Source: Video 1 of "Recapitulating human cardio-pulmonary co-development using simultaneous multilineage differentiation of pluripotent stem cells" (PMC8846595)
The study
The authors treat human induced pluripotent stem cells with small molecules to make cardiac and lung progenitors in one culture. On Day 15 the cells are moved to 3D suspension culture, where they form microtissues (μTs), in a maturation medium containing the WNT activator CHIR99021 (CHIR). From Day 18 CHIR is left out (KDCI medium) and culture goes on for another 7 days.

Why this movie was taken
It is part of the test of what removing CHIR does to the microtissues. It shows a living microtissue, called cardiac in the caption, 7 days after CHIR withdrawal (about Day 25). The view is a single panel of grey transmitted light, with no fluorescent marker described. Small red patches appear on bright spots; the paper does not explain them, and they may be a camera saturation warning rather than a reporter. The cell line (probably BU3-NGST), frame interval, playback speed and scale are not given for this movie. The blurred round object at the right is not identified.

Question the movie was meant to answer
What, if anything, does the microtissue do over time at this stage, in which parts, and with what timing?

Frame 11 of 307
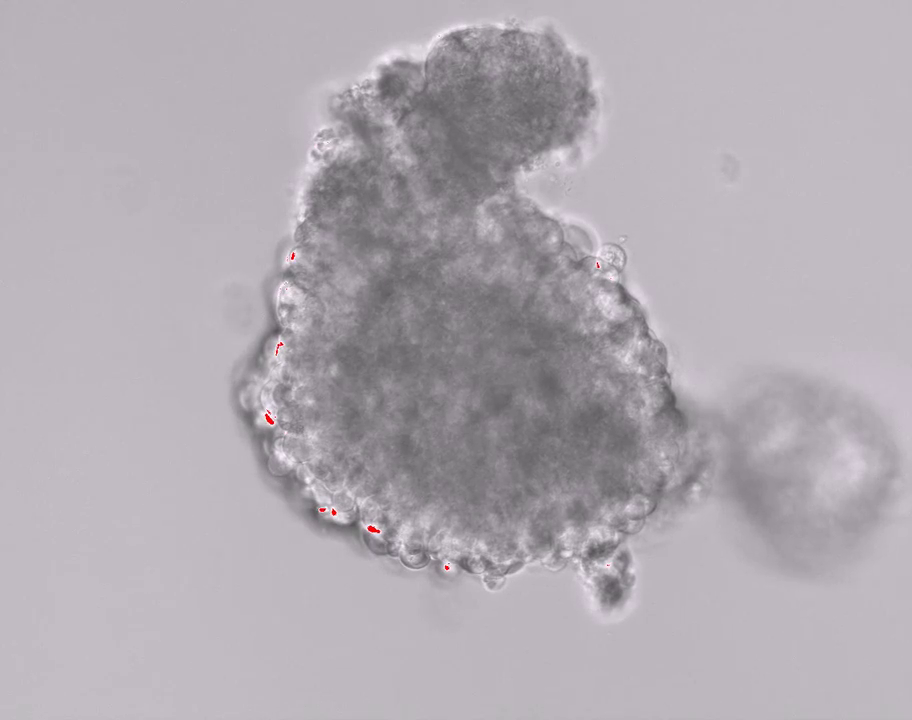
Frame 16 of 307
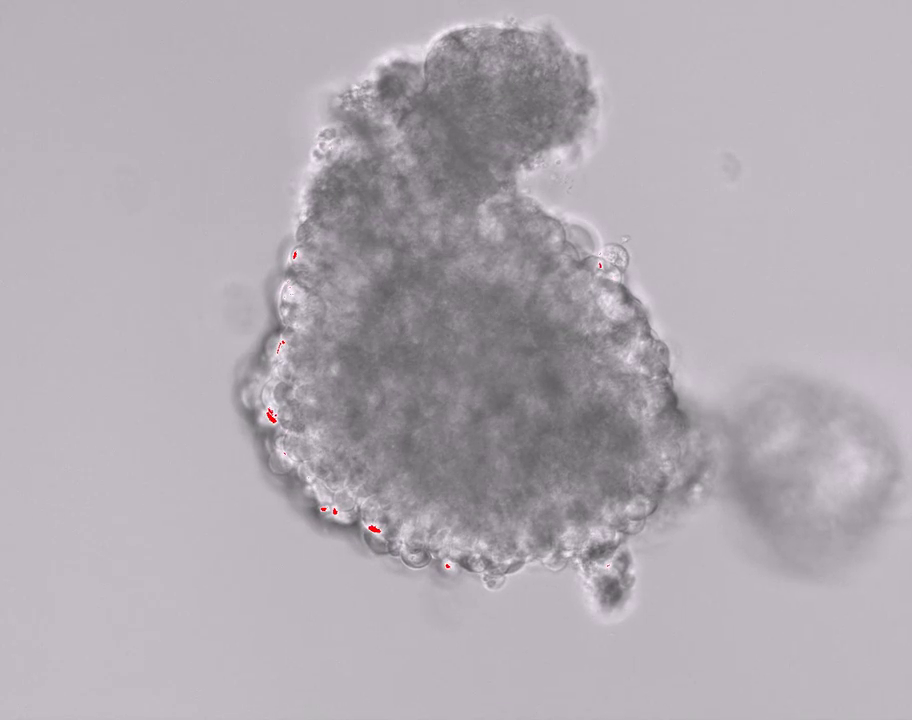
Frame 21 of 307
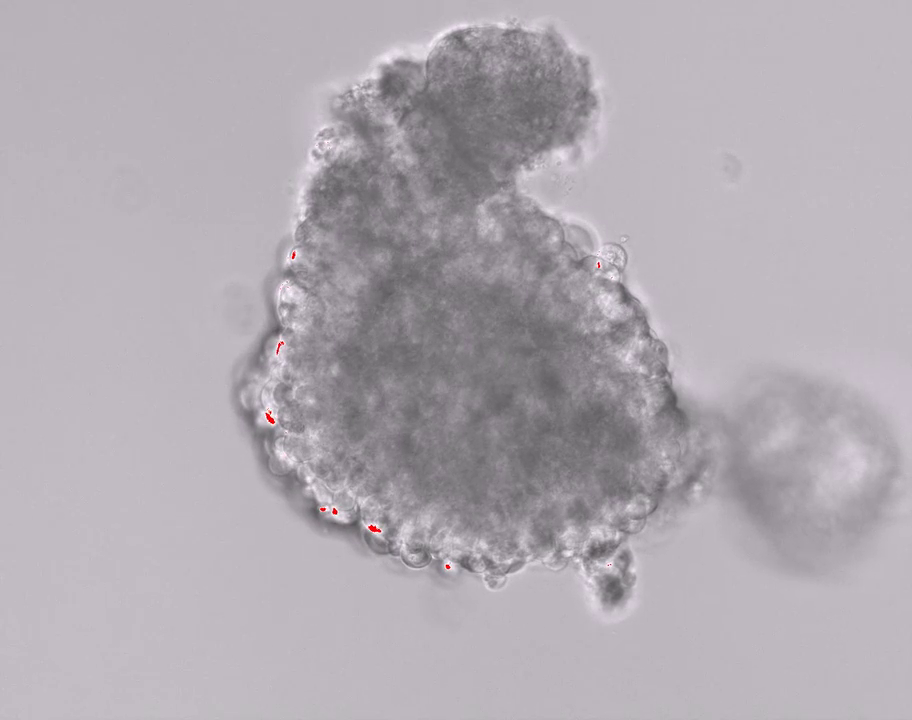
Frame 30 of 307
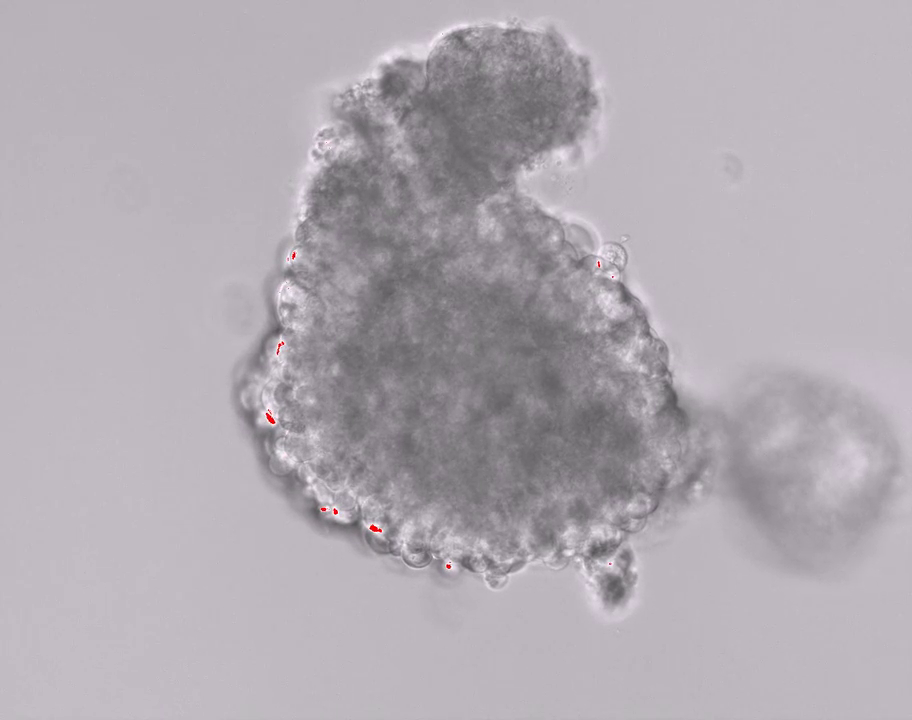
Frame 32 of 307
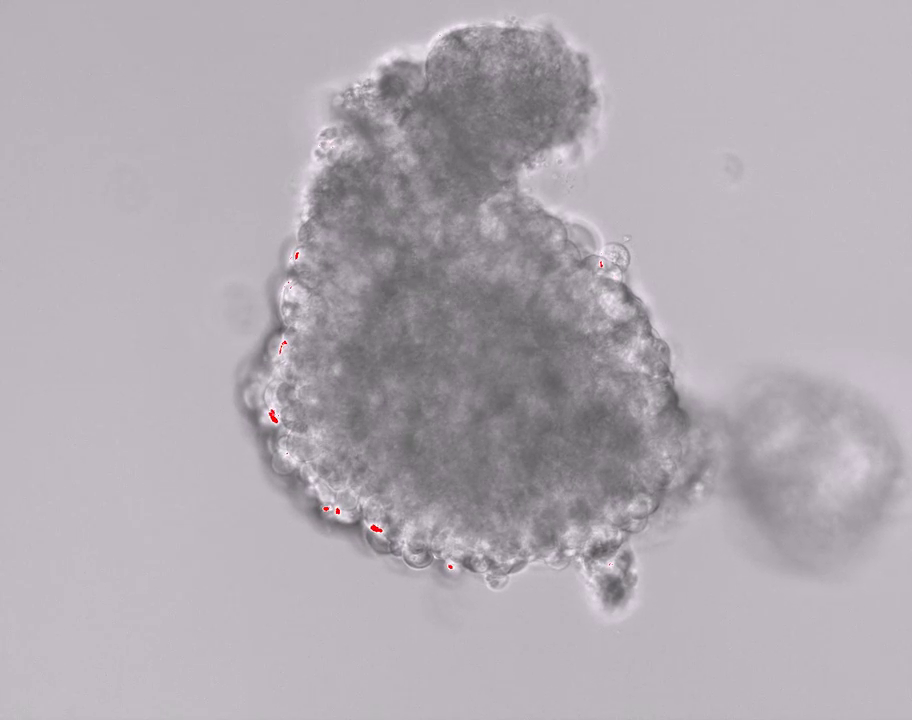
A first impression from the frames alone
Beating works as a one-sided hinge, not a squeeze of the whole tissue. Seen: at each beat the lobe tilts toward the outer flank while the body turns slightly the other way. The notch opens, the outer side of the junction shortens by about 4% (earlier measurement), and the middle of the body narrows by only about half a percent. A uniformly contractile aggregate should shrink more evenly. Inference: an eccentric band of coupled cardiomyocytes may cross the outer neck and act as a flexor, with the lobe and much of the body as non-muscle or weakly contracting load. In a heart-lung co-differentiation this could mark a cardiac domain inside a mixed tissue. Alternatively, muscle is widespread and the thin neck simply yields most.

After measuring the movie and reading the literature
Mini-heart tissue beats by bending at one edge
In one lab-grown human heart tissue, every measured beat was mostly a bend: a strip on the outer side of a narrow neck shortened by about 4-5% and swung a nearly rigid lobe by 2 degrees, while most of the tissue hardly changed size; why that strip shortens most (more muscle, or softer tissue) is not settled.

The first reader's description holds for this one tissue. It beats every 20.4 frames, and in 14 of 14 measured beats the outer side of the neck shortens more than any other region tested. That side shortens by 4-5%, the notch opposite opens by 4%, and the lobe swings about 2° against the body, while body width falls only 0.5% and whole length does not shorten. Between beats the same measure gives about 0.05%, and artificial even contractions are recovered in nearly every region.

The strain map narrows the claim in two ways. The lobe is nearly rigid, within an error of about 0.5%. And the hinge is not the only active place: left flank (-1.7%) and body centre (-1.2%) shorten in step with it, more than the lobe in 14 of 14 beats. The centre is least secure, because focus shifts there.

Why does it bend? The tests that would decide, calcium or troponin in this same tissue and cutting the neck, cannot be run here. A tissue with even muscle and even stiffness should shrink evenly. In a simple elastic model, one directional contracting patch at the outer neck explains 72-77% of the non-rigid motion in each beat, even contraction at most 20%, and a blind scan of 109 positions chose the same outer-neck spot in 14 of 14 beats. But the fit depends on alignment: an isotropic patch explains 40%. And a model with muscle everywhere, a 30-fold softer outer neck and a 4-fold stiffer lobe reproduces the regional strains, though it explains only 56% of the motion. So an off-centre flexor is favoured at about 0.6, with uneven stiffness at about 0.3.

Nothing here shows what the lobe is: lung, connective tissue, or heart muscle that is stiff or seen end-on. There is no reporter.

The paper says only that contraction was seen. Its figures of other samples point both ways: Fig. 6c shows troponin in a one-sided band beside an unstained mass, while Fig. 5e shows it widespread. Uneven strain is already mapped in tethered human cardiac microbundles (PMC10965069). What is left as new is a free, lobed tissue beating by a one-sided bend, in one sample; Video 2 cannot test it. Calcium imaging of necked tissues, then troponin T and NKX2-1 staining of the same tissue, would decide.

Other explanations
1. Muscle everywhere, uneven stiffness, outer neck yields most (about 0.3). For: the outer neck looks loose and thin; with soft neck and stiff lobe the regional strains match; wide cTnT and calcium in other samples. Against: needs 30-fold one-sided softness, a stiff lobe and one shared fibre direction; R2 0.49-0.60, below the single patch at 0.75; with isotropic stress at most 0.17. Not excluded. A soft whole neck, thin on both sides, gives neck only -2.6%.
2. Even surface shell of muscle over a passive core. Against: the smaller lobe should shorten more than the body; it does not.
3. Out-of-plane rocking or focus change (about 0.05 as main cause). For: 2-5% loss of sharpness in neck and centre. Against: outer edge shortens while the notch gap widens and lobe size holds. It may bias sizes.
4. Drift or tracking artefact: excluded as the cause by the between-beat null and synthetic tests.
5. A single hinge with no other contracting site: not supported, 14 of 14 beats.

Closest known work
Nearest: PMC10965069 (MicroBundleCompute; passages opened). Same: Lucas-Kanade strain maps showing uneven contraction in beating human cardiac tissue, and synthetic data with a passive inclusion. Differs: engineered, tethered microbundles; no free bending, no mixed lineage.
PMC8846595 (source, opened): same tissue type, one-sided cTnT band in Fig. 6c; not linked to motion.
PMC10643565 (passages opened): motion of cardiomyocyte clusters differs with depth and viewing angle, a caution for any 2D reading; no hinge.
PMC8192303 (passages opened): heart-forming organoids with foregut tissue; circular or wave-like beating by calcium; no strain map.
PMC5618030, PMC5805275: seen as search results only.
Left as new: a free, lobed tissue from heart-lung co-differentiation whose beat is a one-sided bend with a near-rigid lobe, in one sample. My searches covered titles and abstracts only.

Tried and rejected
Lasting bending from the slow lobe-body shift: rejected; lobe, neck and body all turn about -3° and relaxed area changes are under 1%. Contraction wave: onsets agree within about 0.3 frame, below what duplicated frames resolve. Video 2 strain map: rejected, fluorescence change confounds tracking and beats disagree (SD 1.4 px). Rejecting the soft-neck rival because it over-shortens the lobe: withdrawn after a stiff lobe was added to the model. Phase correlation failed on a library option, replaced by Lucas-Kanade.

